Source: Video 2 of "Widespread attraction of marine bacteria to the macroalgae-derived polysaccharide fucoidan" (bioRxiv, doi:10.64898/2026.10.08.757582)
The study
The authors use microfluidic assays to test how motile marine bacteria behave towards, and grow with, fucoidan, a large sulfated polysaccharide released by brown macroalgae.

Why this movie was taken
It follows over time how Pseudoalteromonas sp. ASV16 responds to a low concentration (0.001 mg/mL) of purified fucoidan from Fucus vesiculosus. In a three-inlet channel, fucoidan in artificial seawater, bacteria in seawater, and seawater alone flow side by side at a 4:1:4 thickness ratio, with bacteria in the middle. Flow is then stopped and fucoidan diffuses across the channel. Cells were imaged by phase contrast (10x) at 1 frame per second for 10 min. The movie is a plot of detected positions, not the raw image: each black dot is one bacterium. X runs along the channel and Y across it, in mm (about 1 by 0.9 mm). The paper puts fucoidan in the upper stream, presumably the Y = 0 side; the frames do not label it. The clock runs from 000s to 600s.

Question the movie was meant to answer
Does the distribution of bacteria across the channel change after flow stops, and if so when and in which direction?

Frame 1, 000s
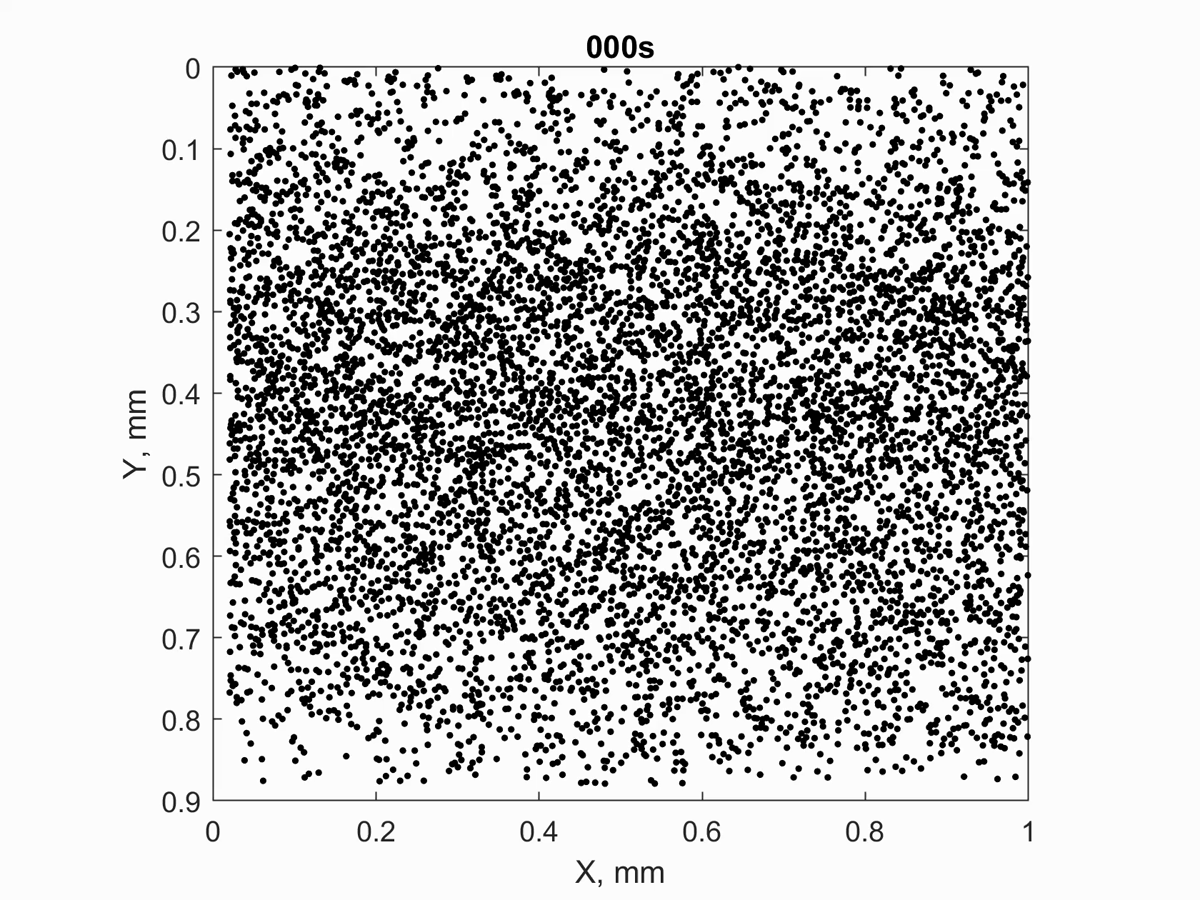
Motile *Pseudoalteromonas* ASV16 cells have just been released from flow, between presumed fucoidan on the Y = 0 side and plain seawater on the other. Marine relatives swim with polar flagella at tens of micrometres per second. In bacterial chemotaxis generally, receptors compare ligand levels over time and, through CheA and CheY, bias when the motor reverses, so cells drift along a gradient. Fucoidan is a large polymer and should diffuse much more slowly than the bacteria spread, so a gradient probably lasts for minutes. The strain itself is chemotactic: other work found ASV16 strongly attracted to laminarin, another algal polysaccharide [PMC10700628]. The experiment asks whether 0.001 mg/mL fucoidan is enough to bias swimming. Random motility alone would spread the population towards both walls alike; chemotaxis would make the spread lopsided.

The population fills a broad central band, densest at about Y = 0.2–0.5 mm and thinning towards both walls, with no accumulation at either. A 1:9 share of the width would make the bacterial stream only about 0.1 mm thick, so cells have already spread well beyond it, probably by swimming out before or as flow stopped. They lean slightly toward Y = 0: the half above the band's core holds roughly 15% more cells than the half below. One snapshot cannot separate early attraction from an off-centre start. This is the baseline for judging any later shift.

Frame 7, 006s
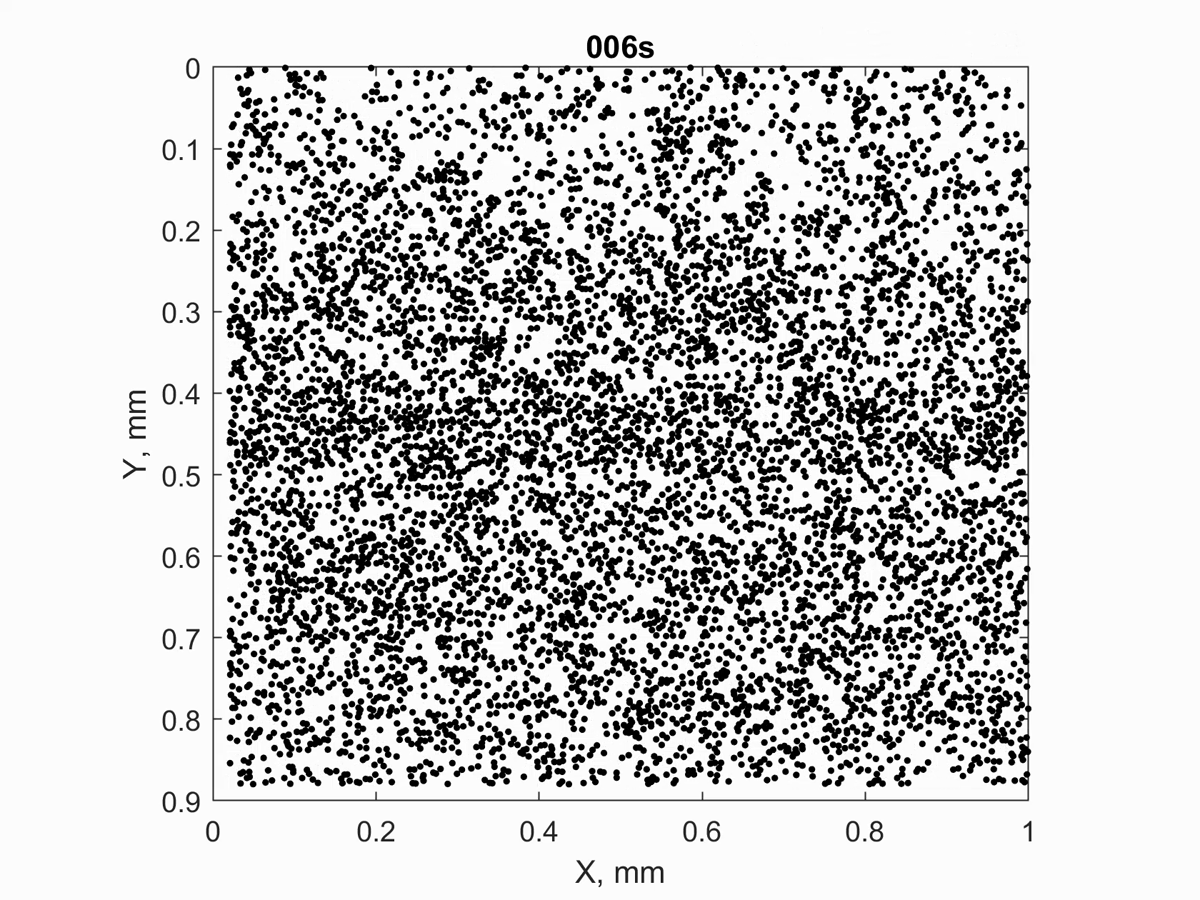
The bacteria are shifting across the channel toward plain seawater. Over six seconds the sparse zone beyond about Y = 0.75 mm fills steadily to the far edge, while the half nearer the presumed fucoidan thins, most at about Y = 0.2–0.38 mm, where roughly a fifth of the cells are lost. The half above mid-channel goes from about 15% denser than the half below to almost 20% sparser, leaving the densest part of the band near Y = 0.4–0.5 mm. An advance of roughly 0.1 mm needs about 15–20 µm/s, plausible for swimming cells; Brownian motion would carry a bacterium only a few micrometres.

Random motility does not predict this. It could level the small starting excess, but it would not carry the population past evenness to the opposite imbalance. The strip within 0.1 mm of Y = 0 does not drain yet, so the loss starts beside mid-channel, where the fucoidan stream should meet the bacteria. A bias in how swimmers cross that interface would fit. However, a large polymer has probably diffused only tens of micrometres, so cells near the far edge have met little of it, and sideways flow as the streams settle is not yet excluded. Whether fucoidan is the cue cannot be told from six seconds.

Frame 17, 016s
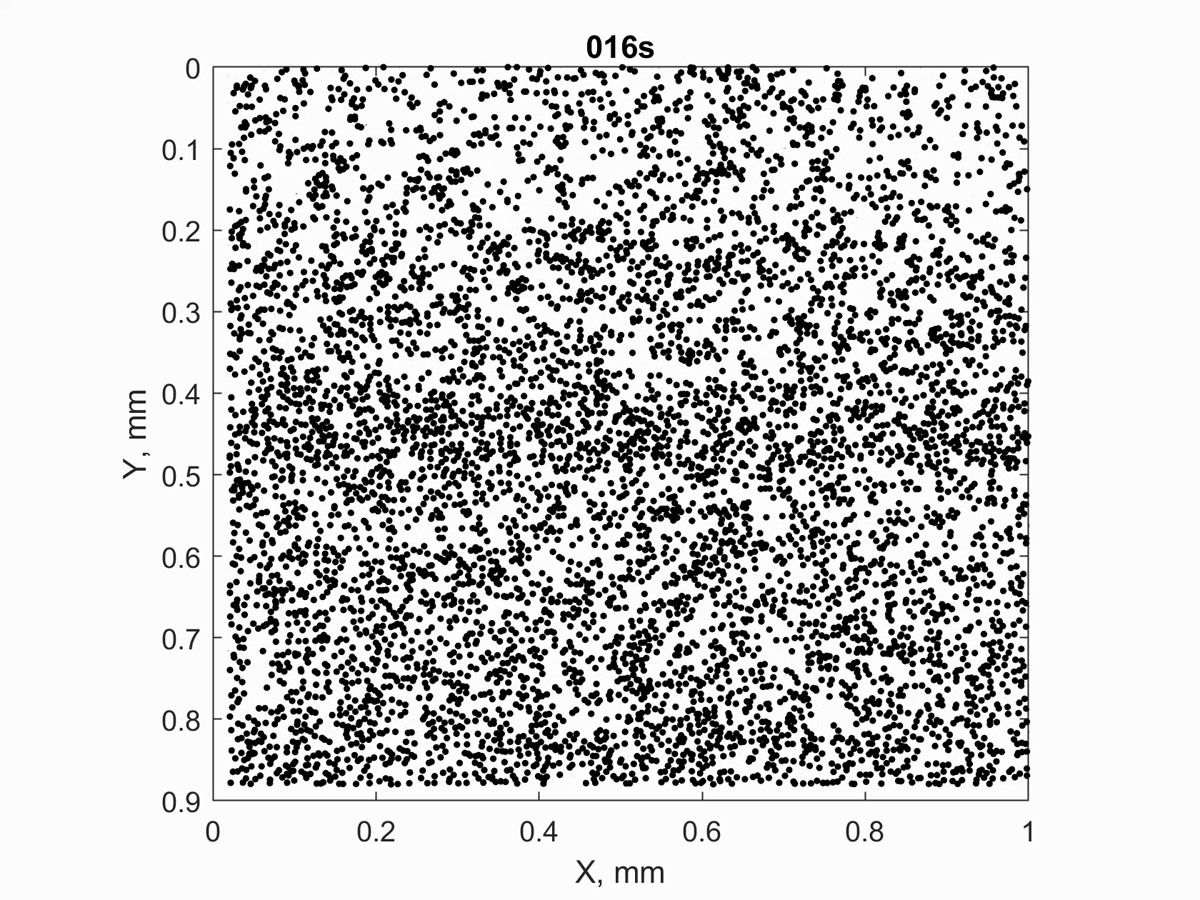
The population is separating into cells that stay and cells that disperse. A ridge persists at about Y = 0.4–0.5 mm, where the 0.1 mm-thick bacterial stream should have entered, while bacteria thin out on both sides of it, around Y = 0.2–0.38 mm and again just beyond the ridge, and become denser beyond about 0.8 mm. The ridge is probably rich in non-motile or slow cells, since Brownian motion would blur it by only a few micrometres in ten seconds, although single cells cannot be tracked here.

Because the ridge holds its position, a bulk sideways flow, suggested earlier, now looks less likely. The swimmers keep leaving the presumed fucoidan half, while those already beyond the ridge run on and start to collect near the seawater wall, where swimming bacteria often linger. About a tenth fewer cells are detected overall, so some have probably left the plane of focus, but the far-wall gain shows real movement.

The presumed fucoidan side gains no excess, so attraction to it is not evident. The growing lopsidedness is more than random spreading predicts, and the starting distribution cannot explain it because it leaned the other way. Avoidance of fucoidan or a response to an unmeasured small solute could.

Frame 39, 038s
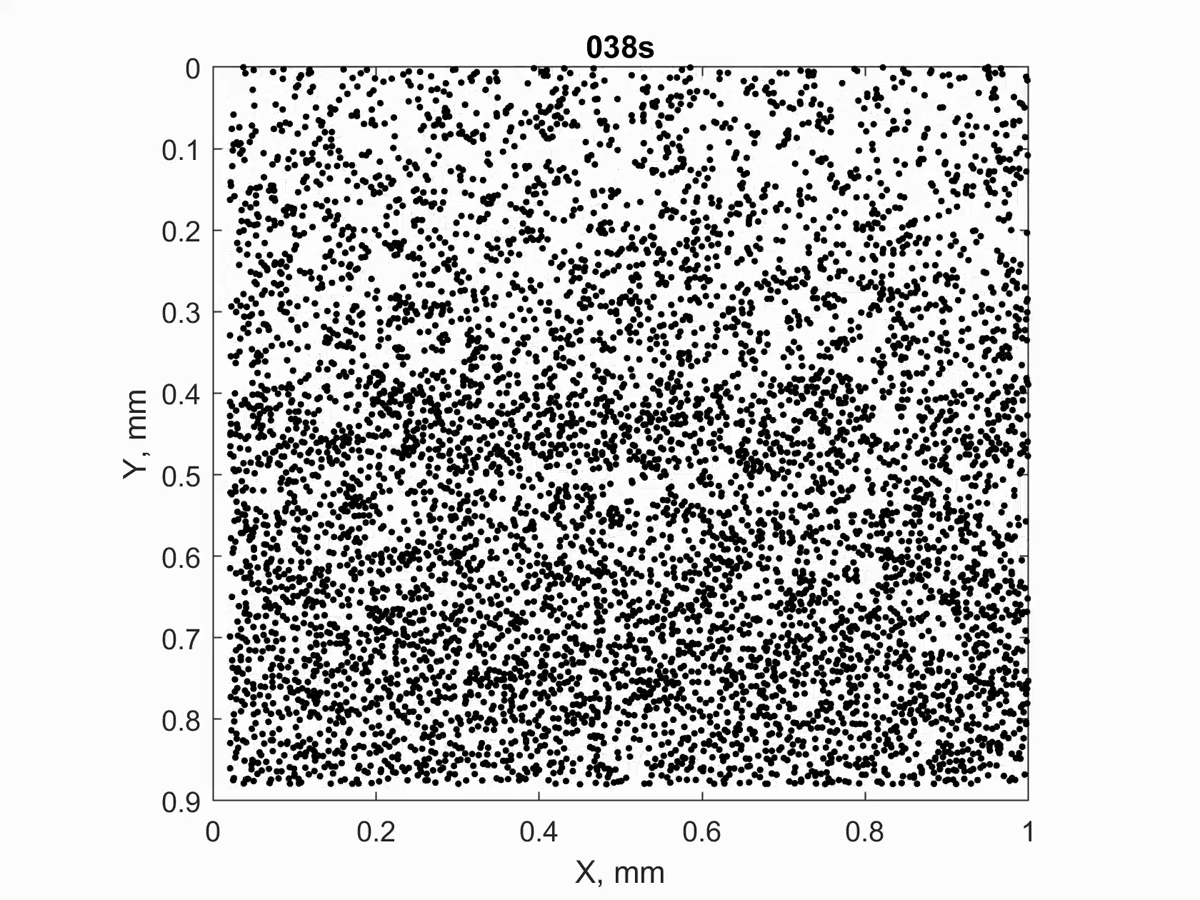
The swimmers keep drifting, as a population, away from the presumed fucoidan side. Over 22 s bacteria thin out further from Y = 0 to about 0.35 mm, while the plain-seawater side gains cells, leaving the upper half with only about half the density of the lower. Random motility should refill the emptier half, so a directional bias is the likelier explanation. The excess no longer hugs the far wall but extends inward to about Y = 0.6 mm, so wall trapping, raised at 16 s, cannot explain it alone.

The losses have spread outward in order: first the zone beside mid-channel by 6 s, and only now clearly the strip along the Y = 0 edge. That is how the upper half would drain if the bias acts near mid-channel and swimmers farther away reach it later. Fucoidan itself has probably diffused only tens of micrometres, but swimmers could meet its interface there and cross more readily toward seawater than back. A faster-diffusing solute could also supply the cue. Because the side is unlabelled, a reversed axis would turn this apparent avoidance into attraction. The ridge at 0.4–0.5 mm persists, though weaker, consistent with poorly motile cells and against bulk cross-channel flow.

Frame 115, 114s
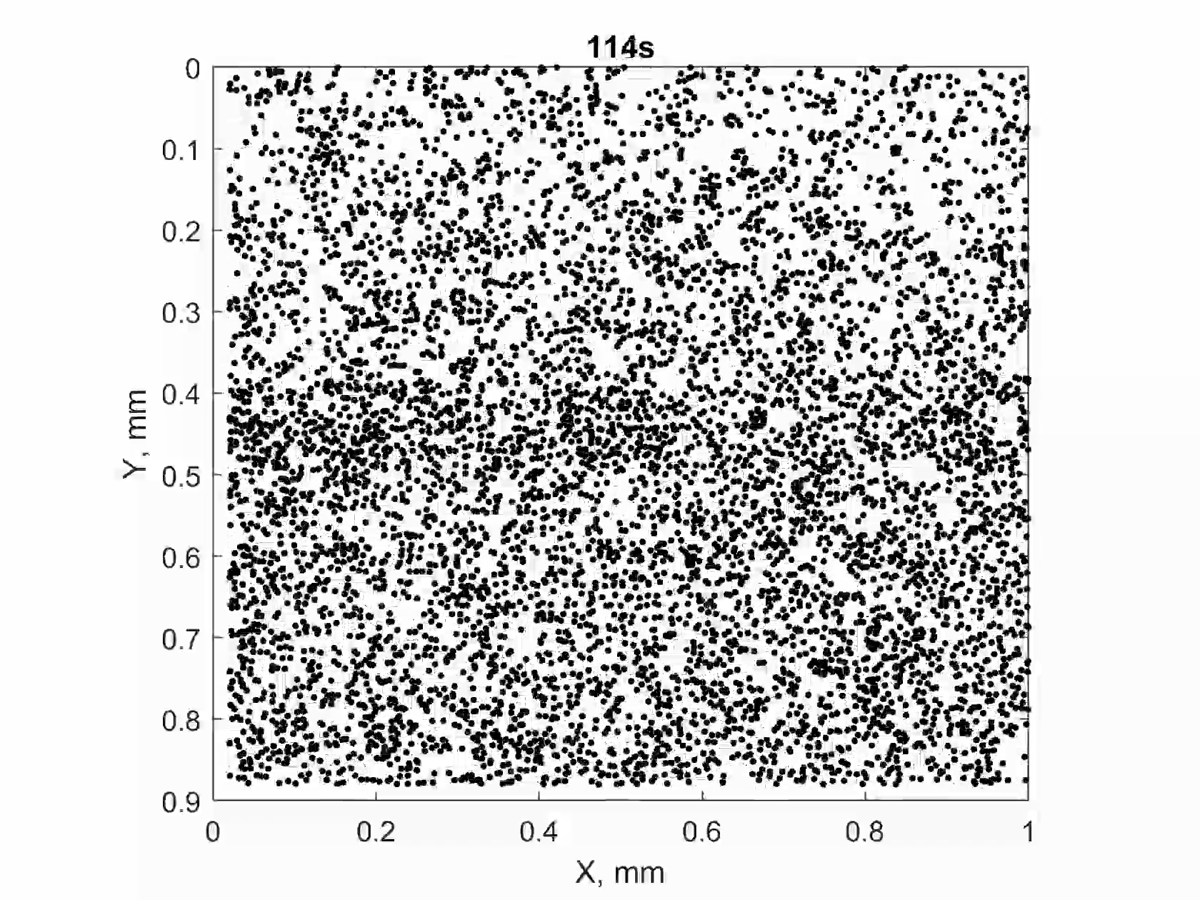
The drift away from the presumed fucoidan side has run its course and is reversing. The imbalance first deepens a little, until about a minute after flow stopped, as the strip along the Y = 0 edge loses roughly another quarter of its cells. After about 80 s bacteria refill the upper half, mainly within 0.2 mm of that edge, while the region beside the ridge changes little and the excess below about 0.6 mm thins. By 114 s the upper half is back to about two-thirds of the density of the lower, and its edge remains sparsest.

Random motility can explain the recovery: its pace matches swimmers with an effective diffusivity of roughly 500–600 µm²/s spreading into emptier water. Attraction to fucoidan could also be starting, but would need an excess on its side, which is not present.

The drainage I suggested at 38 s is therefore transient. Fucoidan's gradient should still be steep, so the bias has faded faster than the polymer could spread. Sensory adaptation, or a small solute evening out within a minute or two, could explain that. Flow disturbance fits less well, since the ridge at 0.4–0.5 mm has not moved, which also still suggests poorly motile cells.

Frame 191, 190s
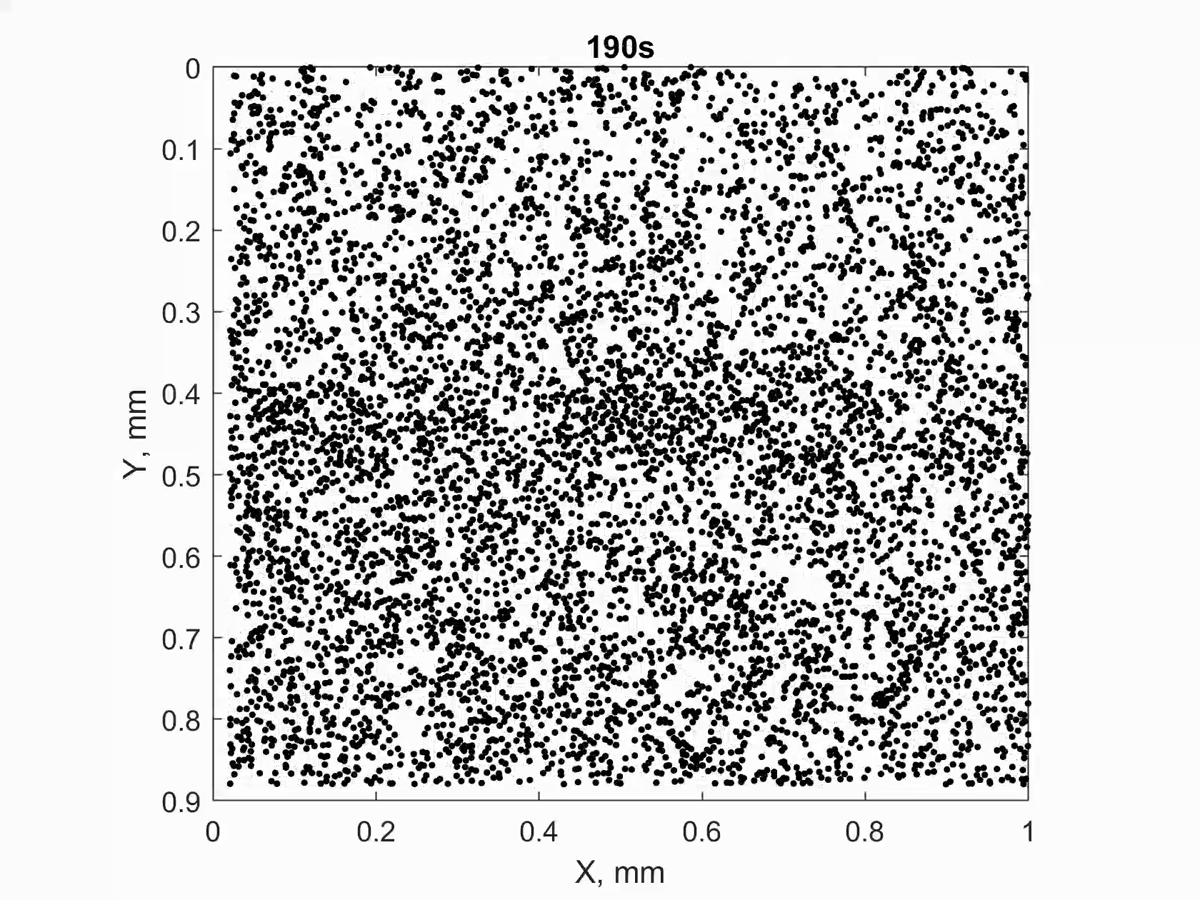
The swimming bacteria keep levelling out across the channel, slowly and without overshooting toward the presumed fucoidan side. Over 76 s the sparse strip along the Y = 0 edge fills in modestly and the plain-seawater half thins a little, but the upper half remains somewhat sparser. Random motility fits this pace: at a few hundred µm²/s, swimmers would need several minutes to even out a channel this wide. Weak attraction could add to the refilling, but it should eventually build an excess on the fucoidan side, and none is visible.

The ridge at about Y = 0.4–0.5 mm still stands out after three minutes. Brownian motion would blur non-motile cells by only 10–20 µm in that time, so a poorly motile subpopulation remains the best explanation. Fucoidan has probably spread only about 0.1 mm, so swimmers crossing mid-channel should still meet a gradient; any bias it causes at 0.001 mg/mL is too weak to see here.

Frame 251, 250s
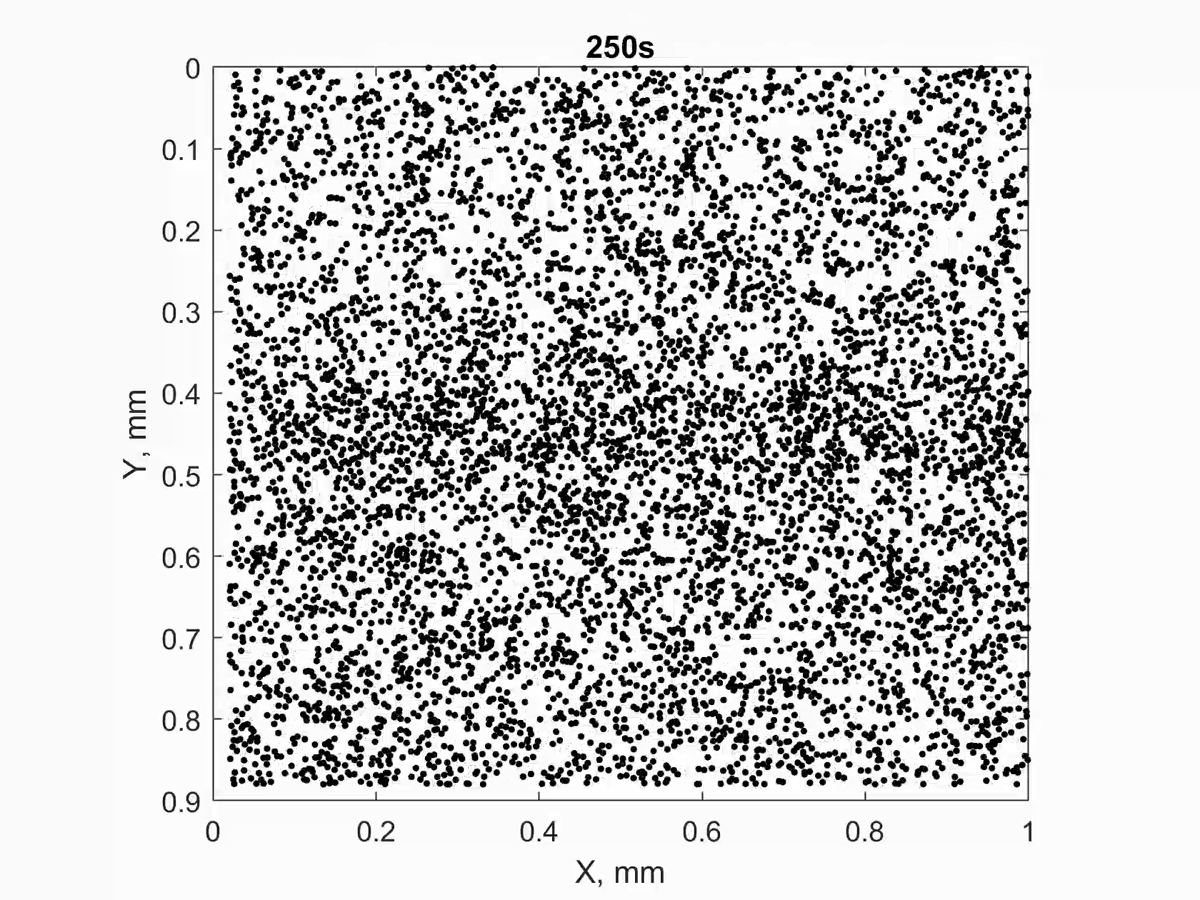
The swimmers are still levelling out across the channel, slowly. Over 60 s the presumed fucoidan half gains a few percent and the plain-seawater half loses about as much, bringing the upper half from about 80% to nearly 90% of the density of the lower. Neither wall gains an excess. The rate is what random motility at several hundred µm²/s predicts for an imbalance relaxing toward evenness. Fucoidan may now have spread 0.1 mm or more, so many swimmers should meet its gradient, yet any chemotactic bias remains too weak to see.

The ridge at about Y = 0.4–0.5 mm still holds its place across the channel. Many of its cells reappear at the same spots from one moment to the next, with no common drift along the channel, and this match fades over tens of seconds. That is how non-motile cells jostled by Brownian motion would behave, and it argues against residual flow carrying them. Some cells on both sides of the ridge keep their positions for a minute or more and are probably stuck to a surface, while swimmers passing through the ridge probably account for its shifting patches.

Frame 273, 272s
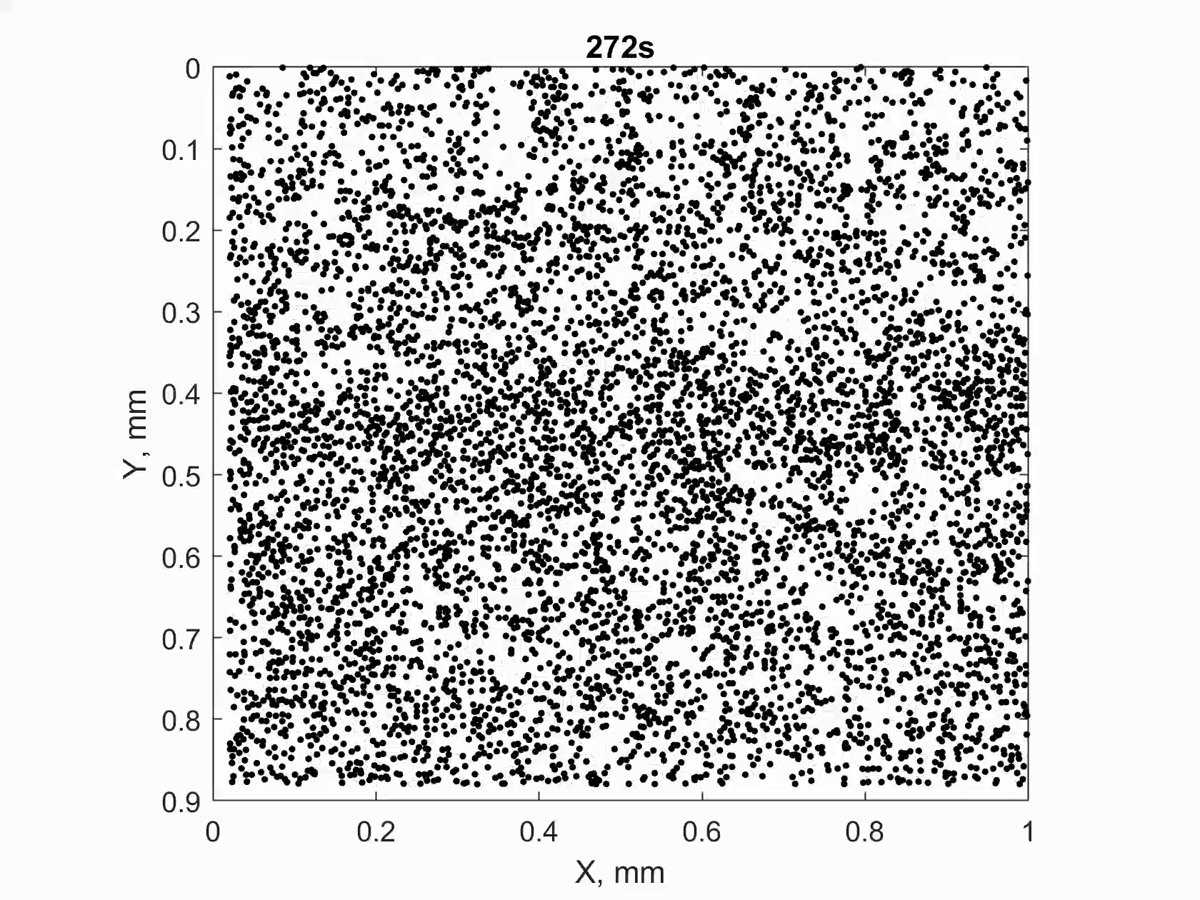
The bacteria show no lasting net movement across the channel in these 22 s. The presumed fucoidan half stays slightly sparser than the plain-seawater half, and the ridge near Y = 0.4–0.5 mm persists. The upper half looks thinner now than at 250 s, but it varies just as much from moment to moment, so this is not renewed avoidance. Small clusters and gaps rearrange within seconds, as expected if swimmers keep crossing a population whose average profile holds.

Little change is expected even without chemotaxis: at a few hundred µm²/s, random motility would need roughly four to five minutes to erase most of a channel-wide imbalance. This interval therefore cannot rule out a weak bias.

The low dose may explain the lack of visible attraction. If the polymer is about 100 kDa, 0.001 mg/mL is only some 10 nM, possibly too little to shift receptor signalling much, although cells might instead sense smaller breakdown products.

